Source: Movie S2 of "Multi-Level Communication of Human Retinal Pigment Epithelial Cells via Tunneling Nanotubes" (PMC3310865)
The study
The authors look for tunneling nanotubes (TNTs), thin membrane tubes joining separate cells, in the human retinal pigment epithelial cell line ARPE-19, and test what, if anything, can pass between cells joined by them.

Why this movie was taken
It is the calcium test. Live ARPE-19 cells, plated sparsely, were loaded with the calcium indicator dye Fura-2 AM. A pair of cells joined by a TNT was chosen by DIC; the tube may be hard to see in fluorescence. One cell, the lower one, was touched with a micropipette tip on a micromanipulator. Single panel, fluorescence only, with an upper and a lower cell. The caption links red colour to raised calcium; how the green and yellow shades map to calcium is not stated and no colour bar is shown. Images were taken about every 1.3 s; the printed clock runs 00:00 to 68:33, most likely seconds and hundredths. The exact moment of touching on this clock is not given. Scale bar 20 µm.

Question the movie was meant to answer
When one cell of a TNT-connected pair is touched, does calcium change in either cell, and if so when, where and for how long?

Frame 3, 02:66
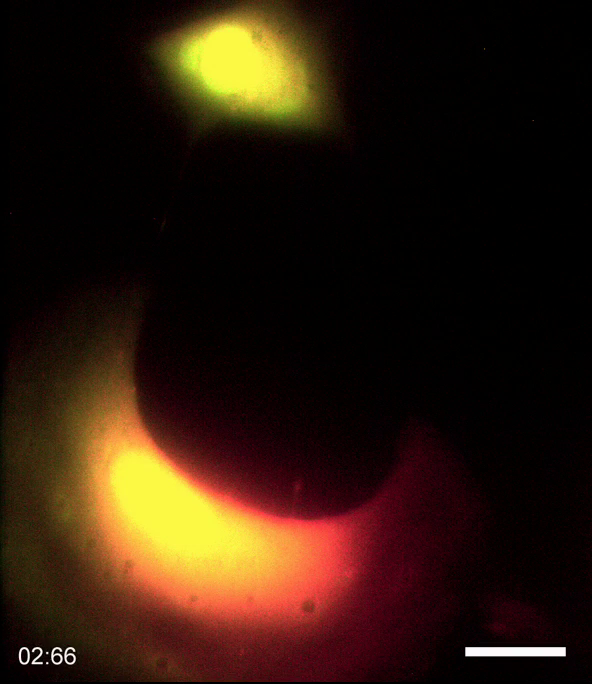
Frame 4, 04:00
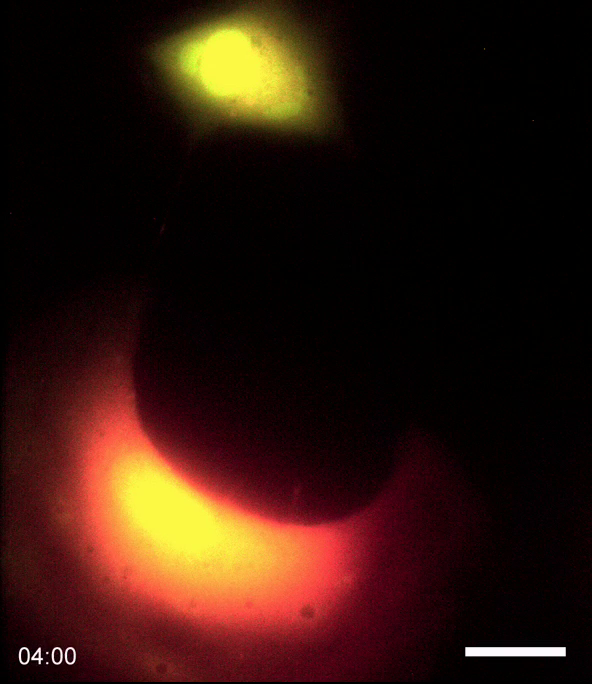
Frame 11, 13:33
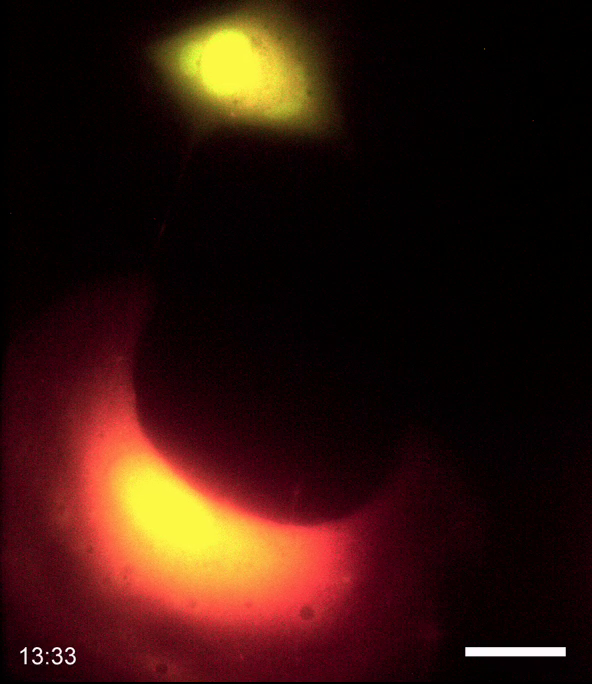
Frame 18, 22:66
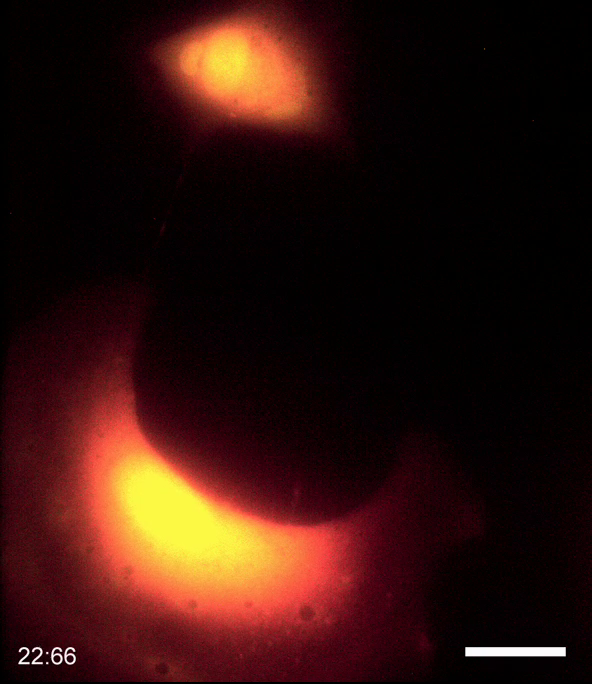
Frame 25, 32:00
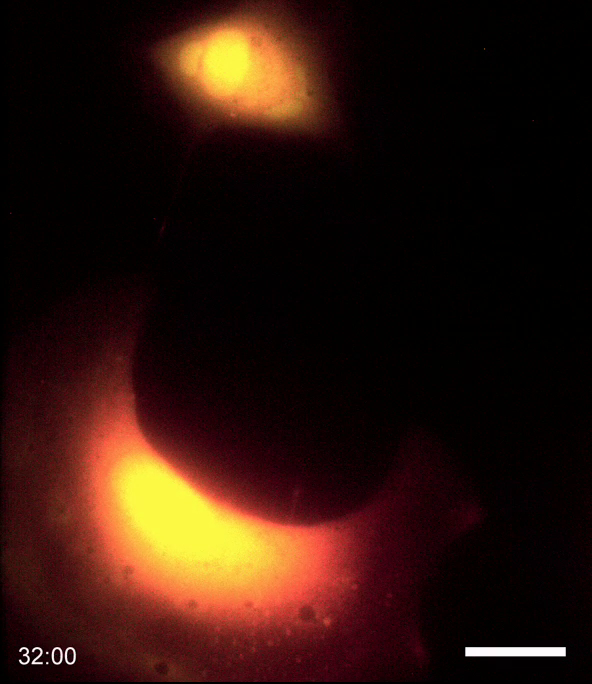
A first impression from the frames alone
The untouched cell responds after a long silent delay, then rises within a few seconds throughout the cell. Frames: the cell is near rest at 16:00, intermediate at 18:66 and high throughout by 21:33, about 15-17 s after the touch. Known: passive leak tends to give a slow, graded rise, whereas IP3-driven release is threshold-like. Inference: a small trigger accumulated until the cell fired its own stores. The delay fits a messenger in a tube but also ATP diffusing from the touch site, and there is no unconnected neighbour in view.

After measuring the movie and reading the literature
Untouched cell answers late, after faint early rise
In the one pair of cells filmed, touching one cell left calcium in its tube-connected partner flat for about 12 seconds, after which it crept up slightly and then rose across the whole cell in a few seconds; the paper already plots this delay, and what carried the signal was not tested.

Nothing in this movie can test what carried the signal: one pair, no unconnected neighbour, no blocker, no tube cut, and the only other movie has no calcium dye. What follows counts 1 of 1 cell.

The delay is real. In pixels that never saturate, the untouched cell's red/green ratio stays flat for ten frames, begins to move at 13.4 s and peaks at 22.8 s. The stimulated margin changes between frames 1 and 2 as a probable pipette withdraws, so half-rise comes about 18 s after touch. Drift is under 0.4 px after frame 3, and the display passes smoothly through the same levels in decay, so neither movement nor a display switch makes the steep rise.

The first reader's 'silent' delay needs correcting: 5, 8, 10 and 19% of the peak precede the steep rise. This foot is clear in the ratio and in green, but red alone steps up once and stays level until frame 15, so I hold its growth less firmly. All eight sectors rise. The one holding the tube base is first in three of three signals, but by only 0.22 s over its neighbours, one of which faces the touch. The tube's bead changes at 9.4 s, beyond off-tube controls; other segments are weak or out of order.

The shape suggests amplification inside the recipient. In a passive tube model none of 180 parameter sets rose as sharply relative to its delay. This rests on assumed dimensions, and one fact speaks against independent firing: in Fig 4L donor, tube and recipient fall together. I put amplification at 75-80%. The reader's specific IP3 and store release are untested. ATP remains nearly as likely a trigger as the tube: astrocyte ATP waves at about 9 um/s would cover the 109 um in about 12 s. The authors' statement that unconnected cells stayed quiet is text only.

The paper already reports the finding. Fig 4 gives a 13.5 s delay, and its trace shows the foot, steep rise and 20 s maximum. Fig 8 has control cells, but measures voltage at 30 s or later. The authors favour calcium diffusion. PMC3469499 argued against simple calcium diffusion in astrocyte-neuron tubes; IP3 transfer in nanotubes is named in a title I could not open.

Left over is a quantified foot and a shape argument against purely passive diffusion, in one cell.

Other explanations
1. Extracellular ATP. For: touch to upper cell about 109 um; ATP-borne transient waves in astrocytes run at 9.3 +/- 1.6 um/s (PMC5640625), giving about 12 s; ARPE-19 waves were modelled with a secreted ligand. Against: tube-base sector leads, though by only 0.22 s over the touch-facing one; bead and top stub change early; authors state unconnected cells were unaffected (text, none shown). A free instantaneous ATP pulse peaks at 6-13 s, so amplification would still be needed. About 40%.
2. Passive calcium diffusion through the tube as sole cause (nearest to the authors' view). For: tube changes before the cell; common decay of tube and cells. Against: shape and flux in 0 of 180 model sets. About 7%; as a trigger only, it is included in the best explanation.
3. Electrical spread. For: coupling in 3 of 10 pairs, Cx43 on 44% of tubes; Fig 8F shows recipient depolarisation by the first time point, 30 s. Against: that sampling is too coarse to match a 13 s onset; coupling in only 3 of 10, whereas calcium spread is called consistent. About 10%.
4. Tube pull: view shifts about 6.3 px in frames 1-3, but 10 s of flat signal follow. About 5%.
5. Artefact (drift, glare, display): under 3% for the steep rise; perhaps 10% for the foot's growth, given red alone.

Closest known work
Nearest opened: PMC3310865 (source): same cell, delay and trace; differs only in favouring calcium diffusion.
PMC3469499 (opened): astrocyte-neuron tubes; neuron calcium rises in 5 cases with depolarisation under purinergic and glutamate blockers, and not in 4 uncoupled cases; argues against simple calcium diffusion. Same idea of recipient-side amplification; different cells and channel.
PMC4466493 (passages opened): ARPE-19 monolayer waves, secreted ligand, gap junctions, IP3 receptors; no tubes.
PMC5640625 (passages opened): astrocyte ATP waves; no tubes.
Not openable: Smith 2011 (PMC3077701) and Lock 2016 (PMC5035603), known only as titles in the reference list of PMC5651011 (passages opened); Lock's title names IP3 through gap junctions in nanotubes.
Left as new: only a quantified foot and a shape argument against purely passive diffusion, in one cell.

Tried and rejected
Speed of a wave through the upper cell: spread is under half a frame; pixelwise rise and decay maps anticorrelate (-0.5 log ratio, -0.26 green); no speed claimed. Travelling signal along the tube: order not monotonic, lower segment not significant; no speed claimed. Red-only check of the foot did not show it growing. Whole-cell mean diluted by saturated nucleus. S1 has no calcium signal. Searches with nothing nearer: checks apart from the papers named.

